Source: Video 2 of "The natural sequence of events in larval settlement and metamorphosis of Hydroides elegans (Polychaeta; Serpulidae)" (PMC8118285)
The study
The authors film larvae of the marine tube worm Hydroides elegans after different settlement cues (natural biofilms, a biofilm of the bacterium Pseudoalteromonas luteoviolacea, or an extract of that bacterium) and compare the order of events.

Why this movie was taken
It is the extract condition. A metamorphically competent larva (5-6 days after fertilization) was put in a 100-fold dilution, in seawater, of a crude preparation containing tailocin arrays (phage-derived bacterial structures, also called MACs) and other cell products, then filmed on a clean slide under a supported coverslip. There is no biofilm. Single panel, unstained, no fluorescent marker, light microscopy (the contrast mode used is not stated). Possible labels: FGC, food-groove cells; PC, prototroch cilia (the prototroch is the larval swimming organ); PT, primary tube; Ptc, prototroch cells. Larvae were followed for 30-60 min in the study; this movie's time span, frame interval and scale are not stated, and many frames are repeats.

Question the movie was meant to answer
What happens to the larva's body, cilia and ciliated cells in the extract, does it attach or make a tube, and in what order?

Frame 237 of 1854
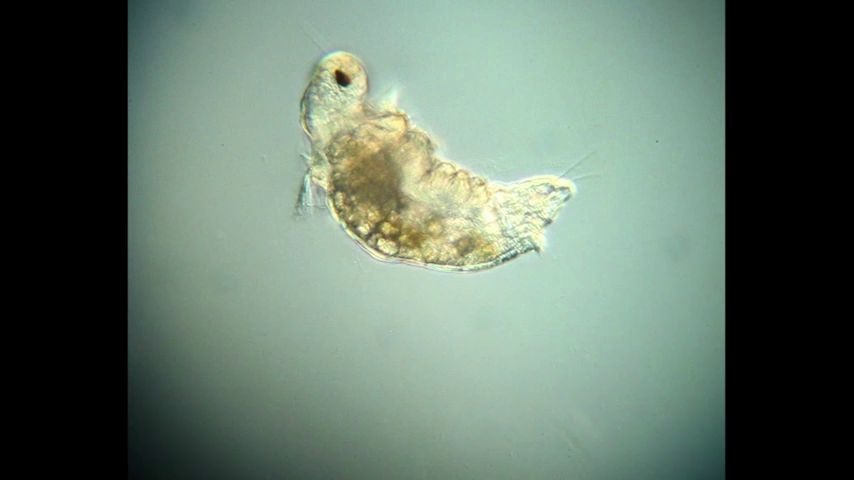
This competent Hydroides elegans larva, a swimming animal that already carries much of the juvenile worm's body plan, is introduced by the title card as shedding mucus and cilia 8 minutes after exposure to the tailocin arrays. Its rounded head bears a dark pigmented eyespot and, at the apex, a few fine projections that are probably sensory cilia. Behind the head, the cells of the prototroch carry the long cilia that drive swimming, and the food-groove cells normally carry captured particles to the mouth. The opaque trunk holds the gut and globular, probably nutrient-storing cells, and the clear tail ends in fine filaments, likely sensory cilia.

On intact biofilms, larvae attach and secrete a primary tube before losing their cilia [PMC11271524]. Here tailocin arrays and other bacterial products reach the larva without a biofilm, testing whether these steps still occur, and in order.

The larva is now strongly bent, with its concave side thrown into folds and its opposite side stretched smooth, which suggests muscle contraction, though one frame cannot separate a passing bend from a sustained response. A tuft of prototroch cilia still projects at the head–trunk junction, so ciliary loss is not complete; whether they beat cannot be judged. A faint strand lies just off the concave side near the tail and may be the shed mucus. No primary tube is distinguishable around the body, and nothing visible shows attachment.

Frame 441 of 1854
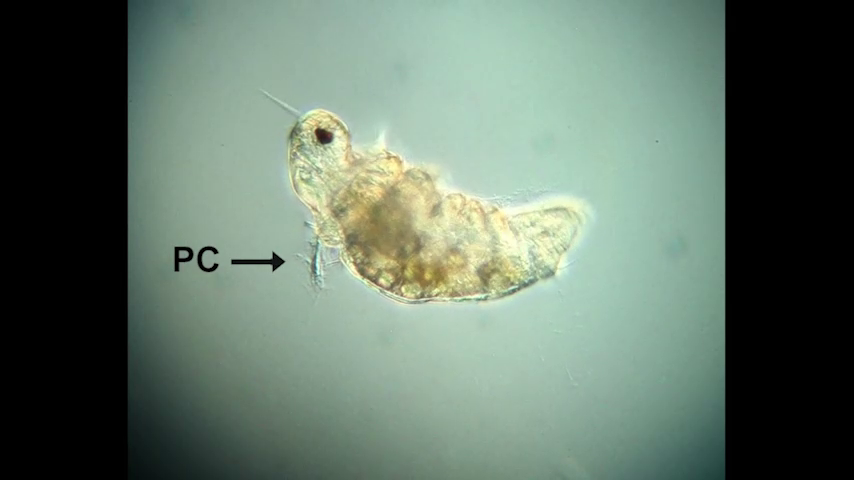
The larva's prototroch is beginning to fray and give off fragments before there is any sign of a tube or attachment. The labelled tuft (PC) stays rooted at the head–trunk junction, but short pieces come to stick out from its side, loose specks lie beside it, and a thin branched thread trails from its tip and moves with it, probably detached cilia held in mucus. Part of the tuft's later narrowing may be a changed viewing angle. The cilia trail in much the same position throughout, which suggests that they are no longer beating normally. In other work, tailocin arrays bind the prototroch and metatroch cilia within a minute and open pores in their membranes [PMC11796346], so the cilia are a likely first target.

A thin granular film also lies along the concave side near the tail, clear of the epidermis. With the title card's mention of mucus, it is probably mucus carrying shed cilia.

The trunk and tail repeatedly straighten and bend again, so the muscles are working in bouts rather than holding one contraction. No primary tube surrounds the trunk. Ciliary loss appears to be preceding tube formation, the reverse of the biofilm sequence, so the extract may be triggering it directly, without the usual preceding steps.

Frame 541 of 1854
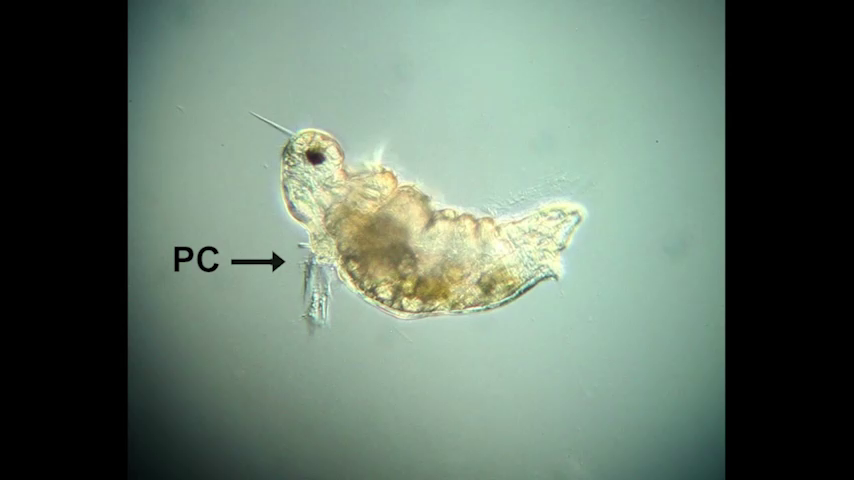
The larva keeps this prototroch tuft while mucus and fine debris collect along its concave side. The cells at the head–trunk junction still hold the cilia, which open into several straight, nearly parallel bundles, longer and fuller than before. The earlier narrowing was therefore mostly a changed viewing angle, although separated, stiff-looking bundles still suit cilia that are losing their coordination. The tuft swings slightly and then spreads but stays on the same side, with no clear swimming stroke. The extract may therefore be disrupting beating before most cilia detach, though sampled frames cannot rule out brief beats.

The film off the concave side becomes a distinct granular streak reaching toward the tail tip. It stands clear of the epidermis, which fits secreted mucus with trapped cilia better than rooted cilia, though sharper focus may account for part of the change.

The prototroch cells form a small rounded bulge at the tuft's base, perhaps an early sign that they are loosening, but it was already there and has not clearly grown.

The larva tucks its tail toward the viewer and extends it again before returning to the bend, so its muscles remain active. No primary tube is distinguishable, and the larva shows no clear attachment.

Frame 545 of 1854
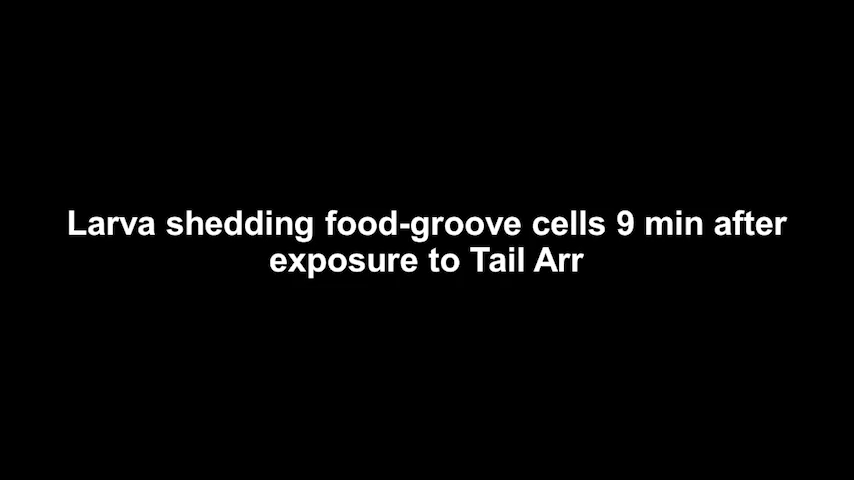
The larva is out of view here, so this interval adds no observed change. The movie's title card says that the next scene shows a larva shedding food-groove cells 9 minutes after exposure to the tailocin arrays, one minute after the stated time of the mucus and cilia scene, though not whether it is the same animal.

Food-groove cells are ciliated cells that carry captured particles to the mouth, so losing them would dismantle the larval feeding apparatus. If whole cells come away, the extract is acting on more than ciliary beating, and the cells must be losing their hold on their neighbours. Nine minutes is short for a response built on new gene expression. A quicker route is likelier, probably signalling that loosens junctions, or direct damage by the bacterial products. Tailocin arrays are known to make pores in larval cilia and to activate p38 MAPK where they bind [PMC11796346], so both routes could start at the same membrane. In the same study's trochophore movie, larvae too young to metamorphose also lose prototroch cilia and food-groove cells in the extract, so this loss does not require competence.

No tube or clear attachment was visible before the cut, so shedding at this stage would support a sequence out of step with settlement on a biofilm.

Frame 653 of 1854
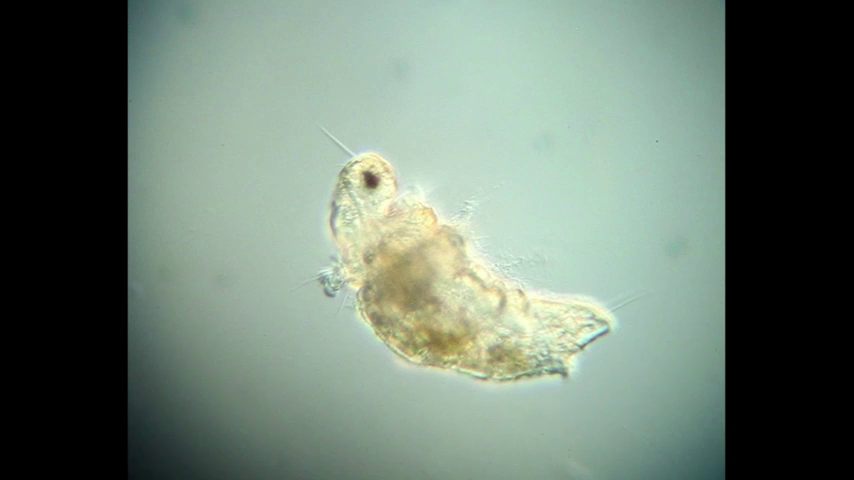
The larva appears to be losing whole ciliated cells, not just cilia. At the head–trunk junction, on the convex side, a small clump of rounded bodies with fine cilia protrudes from the epidermis on what looks like a narrow attachment. Given the title card, these are probably food-groove cells at 9 minutes, but they are unlabelled and lie close enough to the prototroch that prototroch cells are possible. Rounded cells that keep their cilia suggest weakening adhesion to neighbours, by regulated release or by damage; one frame of a new scene cannot show which, or how fast.

Fine, disordered strands also lie along the folded concave side. They resemble the granular streak of the first scene and are probably mucus with detached cilia.

The body otherwise remains coherent, with eyespot, apical and tail filaments in place, so any loss looks local rather than general breakdown. The bend and folds resemble those in the first scene, where the larva repeatedly straightened and bent again. No primary tube or clear attachment is visible.

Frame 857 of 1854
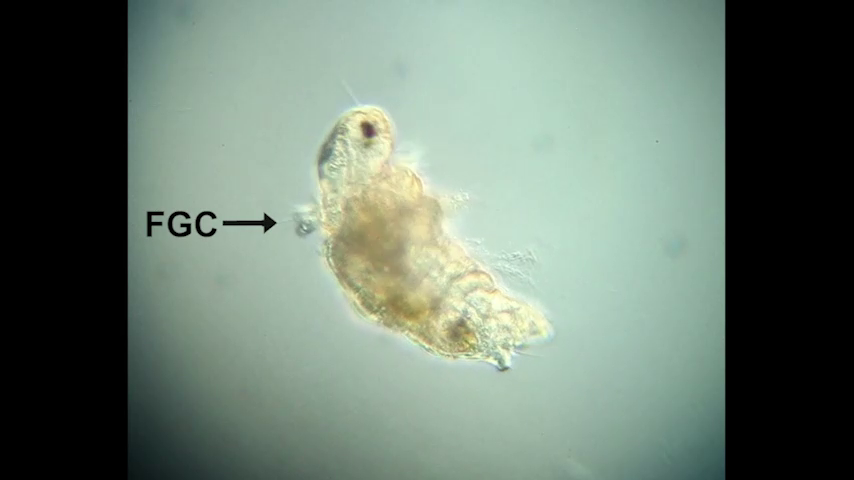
The food-groove cells are coming away from the larva as a clump, but they have not been released. The label now confirms the identity I had only inferred: the rounded, ciliated bodies at the head–trunk junction are FGC. They stay beside the same spot as the larva moves, probably held by remaining junctions or mucus. The clump does not steadily move away, so cell adhesion appears partly lost, with no visible progress to full detachment.

The larva itself remains active. It rolls enough to bring a second eyespot into view, tucks its tail and extends it again, and partly straightens its trunk, so its muscles contract and relax. Widespread tissue death is unlikely, although local damage by the extract remains possible.

The strands beside the concave side form a patch clear of the epidermis. As the larva slides forward by about an eighth of its length, the patch follows only part of the way. That fits shed cilia or cell fragments drifting on a loose mucus tether rather than normally anchored cilia. No primary tube or clear attachment is visible.

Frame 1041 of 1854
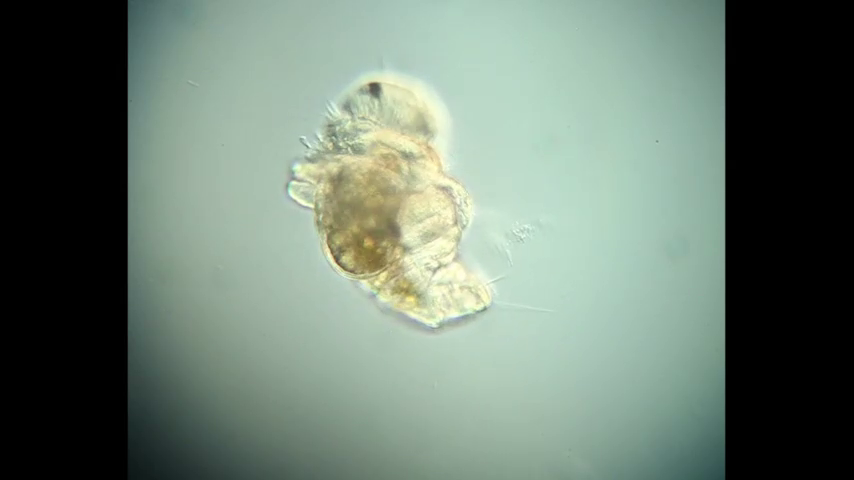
The larva contracts strongly at the end of this interval, shortening by about a sixth and thickening while it rolls to show another face. Until then it mostly rocks and rolls around the same bent posture, with the tail opening and closing. This shows that its muscles are still working, probably under nervous control, while the ciliated cells fail locally.

The food-groove cells make no clear progress toward release: the clump reappears at the same site after each roll, still tethered and bearing fine cilia. After the contraction I cannot identify it. Short cilia and small refractile bodies border the head, so the prototroch region is not bare. The smooth, clear lobes on the flank may be collar or parapodial folds pushed out by shortening, rather than shed cells.

Faint lines run between the trunk and the strand patch, as a mucus sheet would, yet the patch stays nearly in place as the contracting trunk pulls away from it, so any tether is loose. No primary tube or clear attachment is visible.

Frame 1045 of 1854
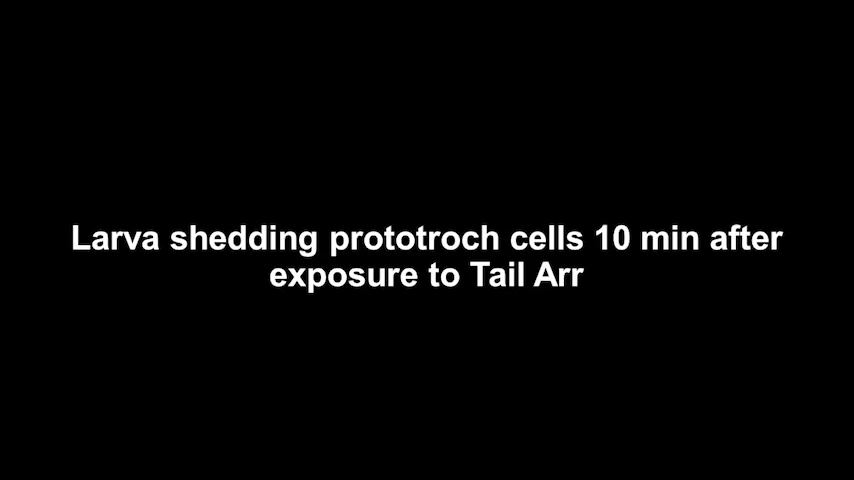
The larva is out of view, so this interval shows no biological change. The title card says the next scene shows a larva shedding prototroch cells 10 minutes after exposure, without saying whether it is the same animal.

Prototroch cells are large, multiciliated cells that power swimming, so losing them whole would end larval locomotion, not just silence its cilia. The stated times put this one minute after the food-groove shedding scene. That is too close to establish an order, especially if the animals differ, and each time marks when a scene was filmed, not when shedding began. Near-simultaneous loss would suggest that both ciliated cell types respond to one fast trigger, either a shared signal that releases larval cells or a shared vulnerability to the bacterial products.

On a biofilm, prototroch loss follows attachment and tube secretion. Neither was visible before the cut, so the next scene can test whether the extract bypasses those steps.

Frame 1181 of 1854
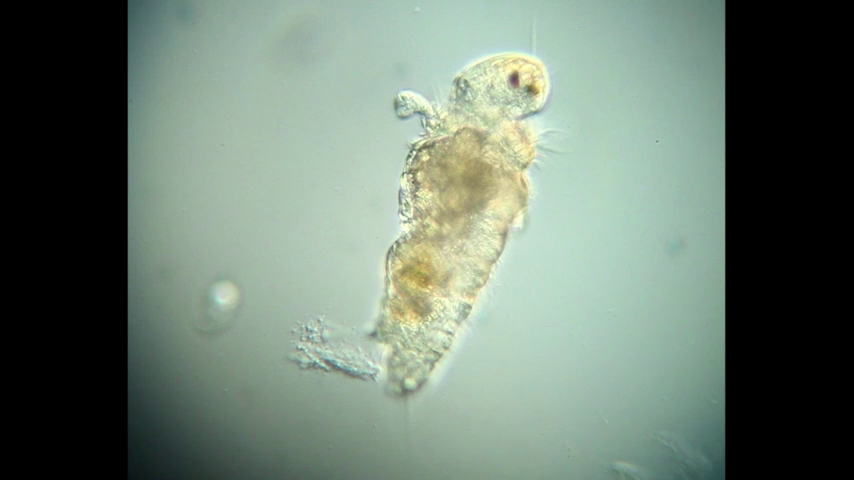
The larva's prototroch seems to be coming apart piece by piece, as whole cells. On one side of the head–trunk junction a rounded, curled mass stands off the body on a narrow stalk, and given the title card it is probably prototroch cells peeling away. It is unlabelled, though, and could be food-groove cells. The opposite side still carries a splayed tuft of long cilia, so the band is not failing all at once. Adhesion probably gives way cell by cell, with the last junctions or mucus forming the stalk; one frame cannot show how fast.

A granular, fibrous patch beside the tail resembles the earlier strands and may hold shed cilia or cells in mucus, though its origin was not seen. A rounded body also lies free of the larva, out of focus; it may be a cell mass already released, but nothing identifies it.

The body is extended and nearly straight, with eyespots and apical and tail filaments intact, so the strong bend of the earlier scenes is not a constant feature. No primary tube or clear attachment is visible, consistent with cell loss bypassing those steps.

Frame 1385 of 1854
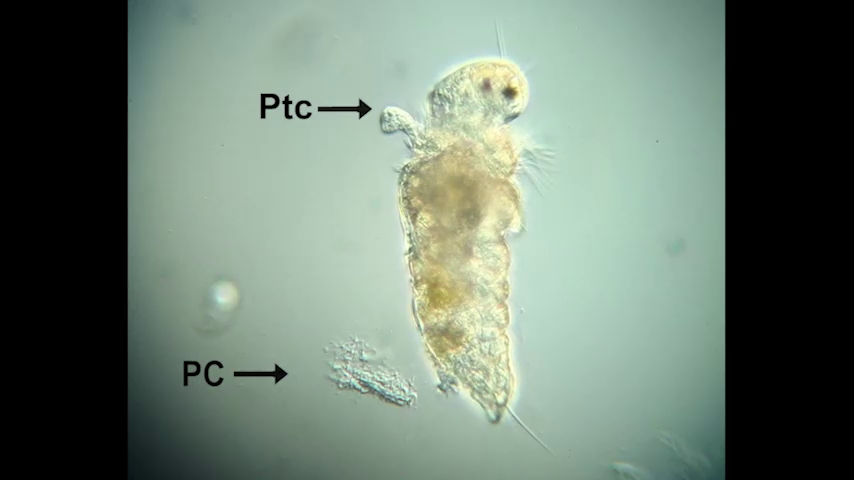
The prototroch is being lost as two separate parts, its cilia and its cell bodies. The labels confirm that the stalked mass is prototroch cells (Ptc) and identify the patch beside the tail as prototroch cilia (PC), so my picture of cells leaving with their cilia intact needs correcting. The Ptc mass looks smooth, without obvious long cilia, so these cells may have dropped their cilia before losing adhesion, though that order was not seen.

The cell mass tilts with the head but stays on its stalk, showing no progress toward release. The opposite side keeps its splayed tuft, so prototroch loss remains incomplete. The shed cilia shift slightly after the tail, then a gap opens between them, which suggests drag by water or a weak mucus link rather than anchorage.

The larva swings its trunk and straightens its flank, so its muscles still work while ciliated cells fail locally. No primary tube or clear attachment is visible, further supporting loss without settlement.

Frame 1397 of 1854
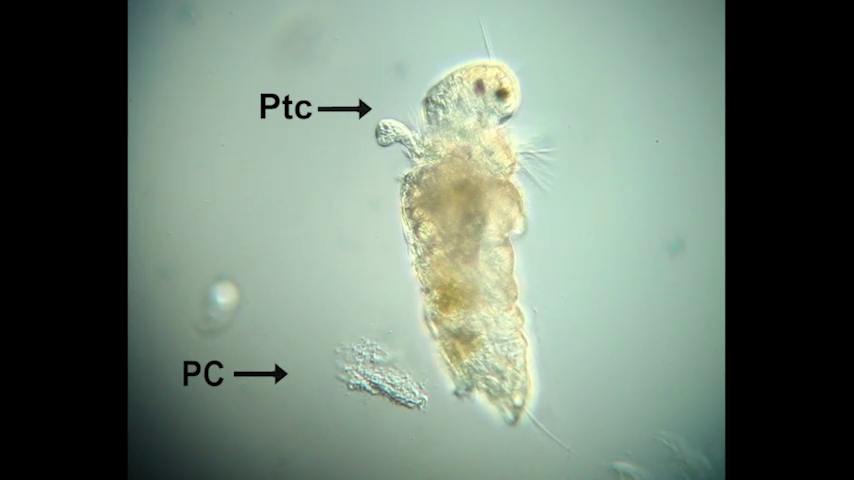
The larva makes one small, brief movement, and prototroch loss does not visibly advance. Its tail swings away from the shed cilia as its head tips slightly the other way, and then it holds still. This could be a mild muscle flexion or partly a passive pivot.

The prototroch cell mass dips toward the trunk but stays on its stalk, so the last junctions, stretched cell material or mucus still hold it, probably as a flexible hinge. Across the body, the splayed tuft keeps its place and shape, with no sign of a swimming stroke.

The shed cilia follow the tail only part of the way, so the gap widens slightly. That fits drag by water or a yielding mucus strand, while a small tag of material on the tail's flank moves fully with it and must be more firmly attached. There is still no visible tube or clear attachment.

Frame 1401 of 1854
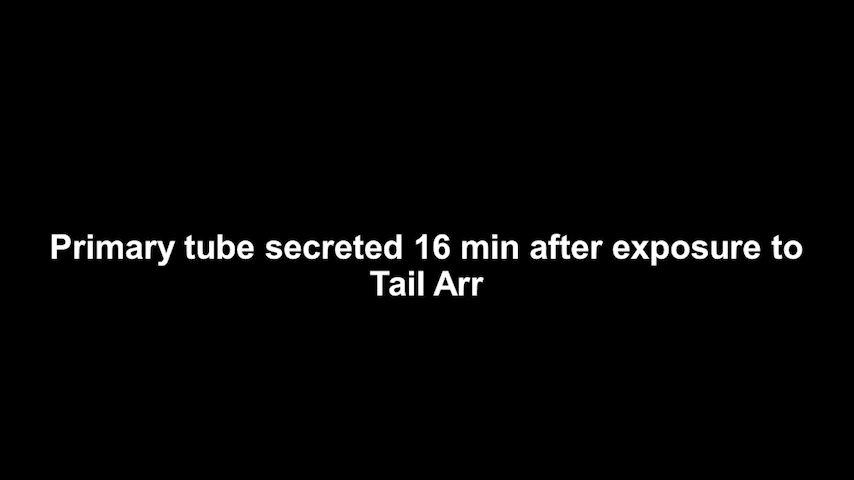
The larva is out of view, so this interval shows no biological change. The title card says that the next scene shows a primary tube secreted 16 minutes after exposure, without saying whether it is the same animal.

The primary tube is the thin, clear, organic sheath that a settling larva lays around its trunk before it builds the calcified tube. Secretion within minutes probably draws on material already stored in epidermal gland cells and released by exocytosis, so it need not wait for new gene expression.

If the tube is there, the extract does not abolish this step, and my reading that cell loss bypasses settlement was too strong: reordering would fit better, with ciliated cells failing at 9–10 minutes and secretion seen later. The times mark filmed scenes, not onsets, so that order stays tentative. The next scene can test whether the tube encloses the trunk and whether the larva is attached, since secretion alone would not show attachment.

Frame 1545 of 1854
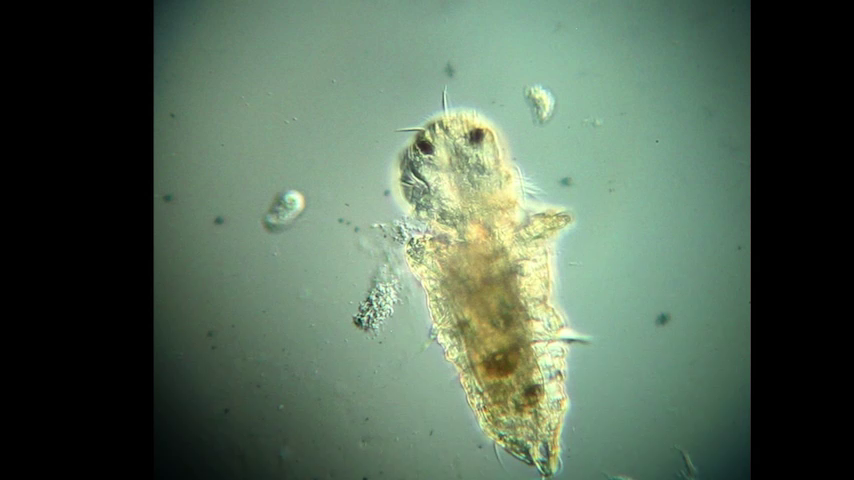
The larva has lost much of its swimming apparatus, but a tube around its trunk is still not obvious at the stated 16 minutes. No large prototroch tuft stands out at the head–trunk junction, only a small fan of short, fine cilia along one side of the head. Two rounded bodies lie free nearby and may be ciliated cells that were fully released, though their origin was not seen.

Granular material clings to the junction and continues into a loose, oblong clump beside the trunk. The clump closely resembles the labelled prototroch cilia of the previous scene, so it is probably shed cilia and cell fragments in mucus rather than tube material. A primary tube, being thin and clear, could simply be missed here.

A lobe opposite the clump is probably the juvenile collar, and a stiff spike from the mid-trunk is probably a bundle of chaetae. The extended body keeps its eyespots and apical cilia, arguing against general breakdown. Attachment is not evident.

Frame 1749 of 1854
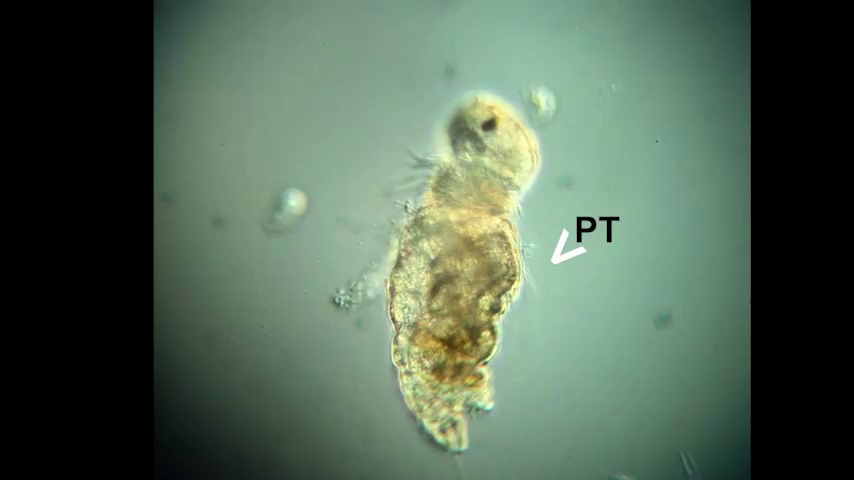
By the stated 16 minutes the larva has secreted a primary tube, according to the authors' label (PT), although I cannot trace its wall. The label first points at the trunk flank just behind the collar; the flank then draws away from that fixed spot by almost a tenth of the body length, and no edge appears in the space it leaves. A thin, clear tube could be standing there unseen. If the label is right, the extract alone can trigger gland-cell release without a biofilm.

The larva keeps moving. Chaetal bundles extend and withdraw on both flanks, the collar folds down against the trunk, and then the body rolls to show one eyespot, creasing deeply near the tail without becoming clearly shorter. This means its muscles still work, and the rolling argues against firm attachment of the body, though a worm can also turn inside a fixed tube.

The roll exposes cilia-like tufts at the head–trunk junction, so ciliary loss may be less complete than I suggested. The loose clump stays beside the trunk instead of turning with it, which fits shed material more than a fitted tube.

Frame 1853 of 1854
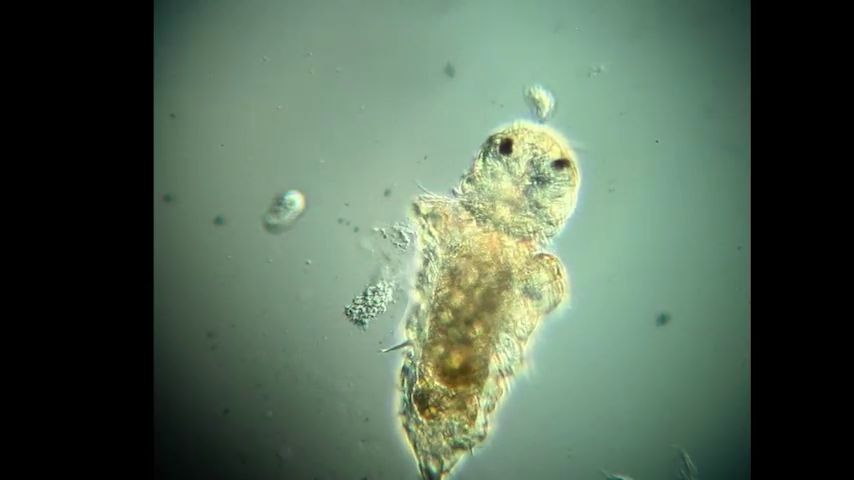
The larva rolls back and goes on using its juvenile body parts. Both eyespots come into view again and the deep creases near the tail ease while the body keeps about the same visible length, so the creasing was reversible movement rather than collapse. The collar then flares to a point on one flank and into a rounded lobe on the other. Chaetal bundles extend, nearly withdraw and extend again, as working parapodial muscles would do.

A few cilia-like tufts still show at the head–trunk junction during the roll, and only sparse, fine cilia remain evident at the end. The two free bodies stay fixed while the larva moves, even when its head comes up beside one of them, so neither is carried by the larva. The granular clump also keeps its place beside the trunk, perhaps in mucus or against a clear tube. The tube's edge remains untraceable, and attachment is not evident.

Together, the scenes suggest that the extract triggers ciliated-cell loss before tube secretion is seen, without clear attachment. Because different animals may be shown, that order remains provisional.

